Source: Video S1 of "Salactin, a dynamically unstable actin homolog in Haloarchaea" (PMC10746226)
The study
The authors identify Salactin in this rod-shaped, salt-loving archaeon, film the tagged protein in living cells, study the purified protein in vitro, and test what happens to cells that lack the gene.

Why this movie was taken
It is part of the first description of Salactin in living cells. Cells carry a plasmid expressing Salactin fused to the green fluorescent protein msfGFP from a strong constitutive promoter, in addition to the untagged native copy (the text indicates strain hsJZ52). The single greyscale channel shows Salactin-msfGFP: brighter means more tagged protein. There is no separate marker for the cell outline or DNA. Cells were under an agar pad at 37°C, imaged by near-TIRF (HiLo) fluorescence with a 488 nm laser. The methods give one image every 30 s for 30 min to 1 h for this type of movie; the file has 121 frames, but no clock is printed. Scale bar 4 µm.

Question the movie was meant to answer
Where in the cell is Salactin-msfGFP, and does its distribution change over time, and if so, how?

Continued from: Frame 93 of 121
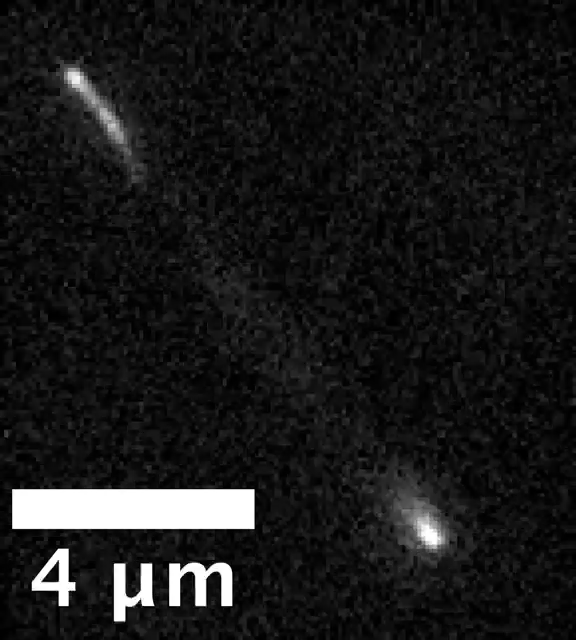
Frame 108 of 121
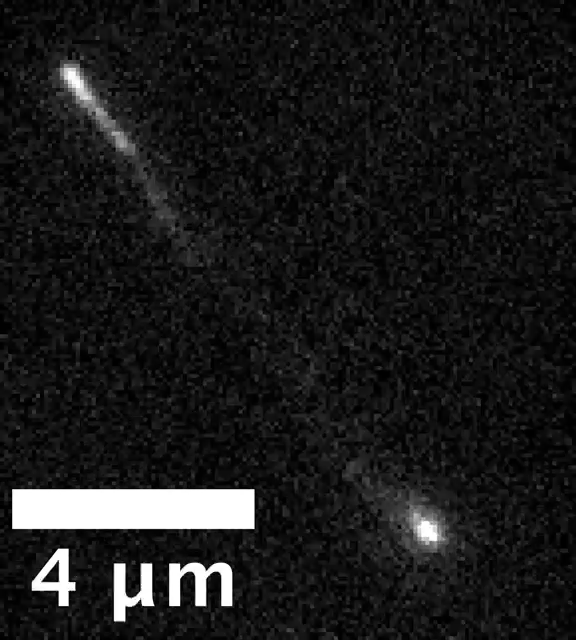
Salactin at the tapered pole briefly shortens, then sustains about 6.5 min of growth. The filament first creeps to about 2.2 µm, then loses roughly 0.6 µm in the next 30 s, stopping near 1.6 µm, about where its brighter stretch ended. This supports loss of a thin outer filament that exposed a shorter bundle member, though rescue of one shrinking filament would look similar. Its tip then advances to about 3.7 µm, averaging 0.3-0.4 µm/min, close to the previous long-growth rate. The basal 1.5 µm or so becomes brighter again while the outer shaft stays dim and at times separated by a faint gap, probably because several filaments overlap near the pole and only one or a few reach farther.

Haze rises along the rod in the 30 s before the tip shortens, as the polar focus dims, so it cannot come only from that loss; polymer leaving the polar bundle or a small focus change are alternatives. It persists around midcell and in the opposite half for about 4 min, then fades as growth continues, consistent with subunit consumption. It crosses midcell without the earlier step, which further weakens the barrier idea, although two abutting cells of similar content would look the same. At the opposite pole, the halo shrinks around a compact core and a faint side arm reappears, reaching about 1.7 µm, perhaps new polymer.

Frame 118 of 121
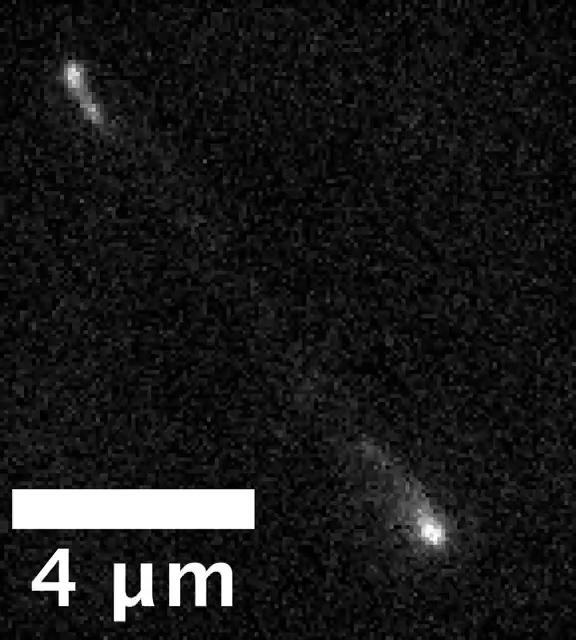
Salactin at the tapered pole reaches its greatest length so far, then undergoes another catastrophic loss. Over 2.5 min the shaft becomes bright farther out, as if shorter bundle members were lengthening, while the faint outer tip is seen at up to 3.9 µm but is too dim in several frames to give a growth rate. Nearly 3 µm is then lost within one 30 s step, at least 6 µm/min, leaving a stub just under 1 µm long. This removes even the formerly bright basal 1.5 µm, so bundle members probably collapsed together; bundling does not guarantee a surviving stub. Loss of a stabilizing cap could explain it, but no cap is visible. A faint patch remains near the former tip, either a fragment or dispersed protein.

The stub holds for 30 s, regrows to roughly 1.4 µm in the next 30 s, then dims and shortens slightly over the following minute. At the opposite pole, the compact core opens into a broad extension that narrows into an arm about 1.9-2.0 µm long. The first lengthening, to about 1 µm, precedes the visible collapse, but most of the gain in length and brightness comes in the 90 s after it. Released subunits may therefore have fed this polymer without starting it.

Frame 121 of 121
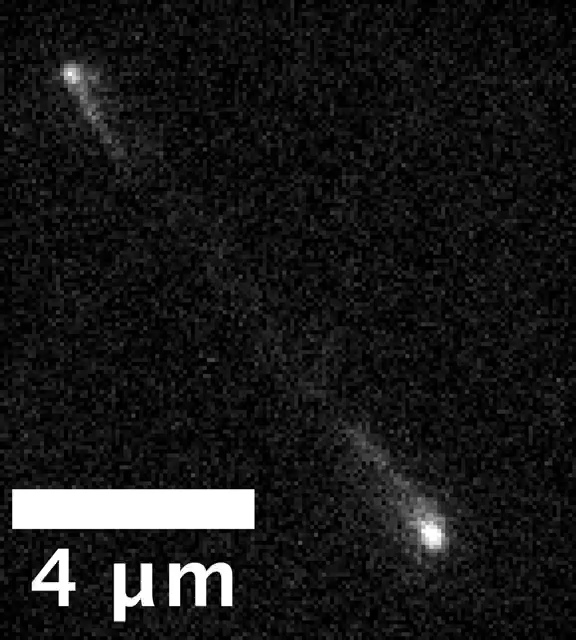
Salactin ends the movie growing from both poles at once. At the tapered pole, the slight shortening reverses within about a minute: the tip advances from roughly 1.0 to 1.6 µm in one 30 s step, then holds for the last 30 s. The shaft becomes thinner and dimmer as it lengthens, so a short bundle has probably given way to fewer, longer filaments. A faint spur beside the focus may be a second filament starting. The opposite arm straightens and extends from about 1.9 to 2.2-2.3 µm in 90 s, within the 0.2-0.4 µm/min range seen before. Its bright core persists, so growth does not exhaust the polar store.

Over about an hour, polar foci outlasted repeated filament growth and abrupt loss, which rules out a static aggregate and fits dynamic instability from anchored poles; other work likewise describes Salactin filaments as dynamically unstable and anchored at the poles (PMC10869688). The final haze at midcell is too close to background to show whether the two halves share one pool. Nucleotide state, any cargo and the effect of overexpression remain unseen.

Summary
Salactin-msfGFP forms filaments rooted at both poles of a roughly 10 µm *Halobacterium* rod, alongside a dim dispersed pool. The filaments grow slowly toward midcell, at about 0.2-0.4 µm/min during sustained phases, then disappear at several µm/min, leaving a polar focus or stub that regrows. At the more active pole, an arm about 2.4 µm long collapsed by 9 min. Its successor lengthened from about 13 min, reached about 3.4 µm and was lost within 30 s near 24 min. After a shorter cycle (24-30 min), filaments peaked near 3.8 µm at 43 min and 3.9 µm at 56 min, and each lost most of its length within the next 30 s. The opposite pole kept a bright core, and more haze for the first half hour; it built a 2.5 µm filament that lost its outer micrometre by 41.5 min, and was extending another at 60 min. Haze sometimes rose with collapse and fell during growth, consistent with subunit exchange, but it also changed at other times. Actin relatives couple such cycles to ATP hydrolysis; that step is unseen here.

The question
In this cell, the movie answers the question clearly: Salactin-msfGFP is concentrated at both poles, in filaments extending toward midcell, with a faint pool between them, and its distribution changes repeatedly. Frame 1 shows the two pools. Frame 19 shows a focus just after collapse, frames 46 and 78 long regrown filaments, and frames 48-49, 87-88 and 113-114 rapid losses. Frame 121 shows both poles extending. Repeated growth and abrupt loss fit dynamic instability, as other work describes for Salactin (PMC10869688), but the mechanism is only partly shown here: thin illumination could hide polymer, and nucleotide state is invisible. A companion movie of the same strain also shows long filaments and their loss at cell ends, but one overexpressing cell cannot show whether native Salactin behaves identically.

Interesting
1. Polar foci outlast filaments, and new arms leave them in different directions. A polar factor may nucleate or anchor Salactin; alternatively, each focus is leftover short polymer. Persistence is certain, its cause is not. Bleach one focus to measure exchange, and seek binding partners by pull-down.

2. A bright segment stayed 1.6-1.8 µm from the pole while the tip moved from 2.6 to 2.9 µm (frames 43-46), suggesting growth at the midcell end. The segment then faded, and focus could have created it, so confidence is modest. Sparse labelling or a bleached mark on a growing filament would test this.

3. The poles cycle out of step, and no filament clearly crossed midcell. Local control, rather than a cell-wide trigger, could set collapse, letting each filament search its own half. The body haze stayed about three times stronger in one half for minutes, yet later crossed midcell without a step, so a barrier, two abutting cells or a tilted rod remain possible; a probable neighbouring cell also meets the rod there. DNA is a plausible cargo, since Salactin is reported to aid DNA partitioning when chromosome copy number is low (PMC10869688), but none is visible. Image Salactin with DNA and membrane markers in many cells at near-native expression, and compare collapse timing between poles.

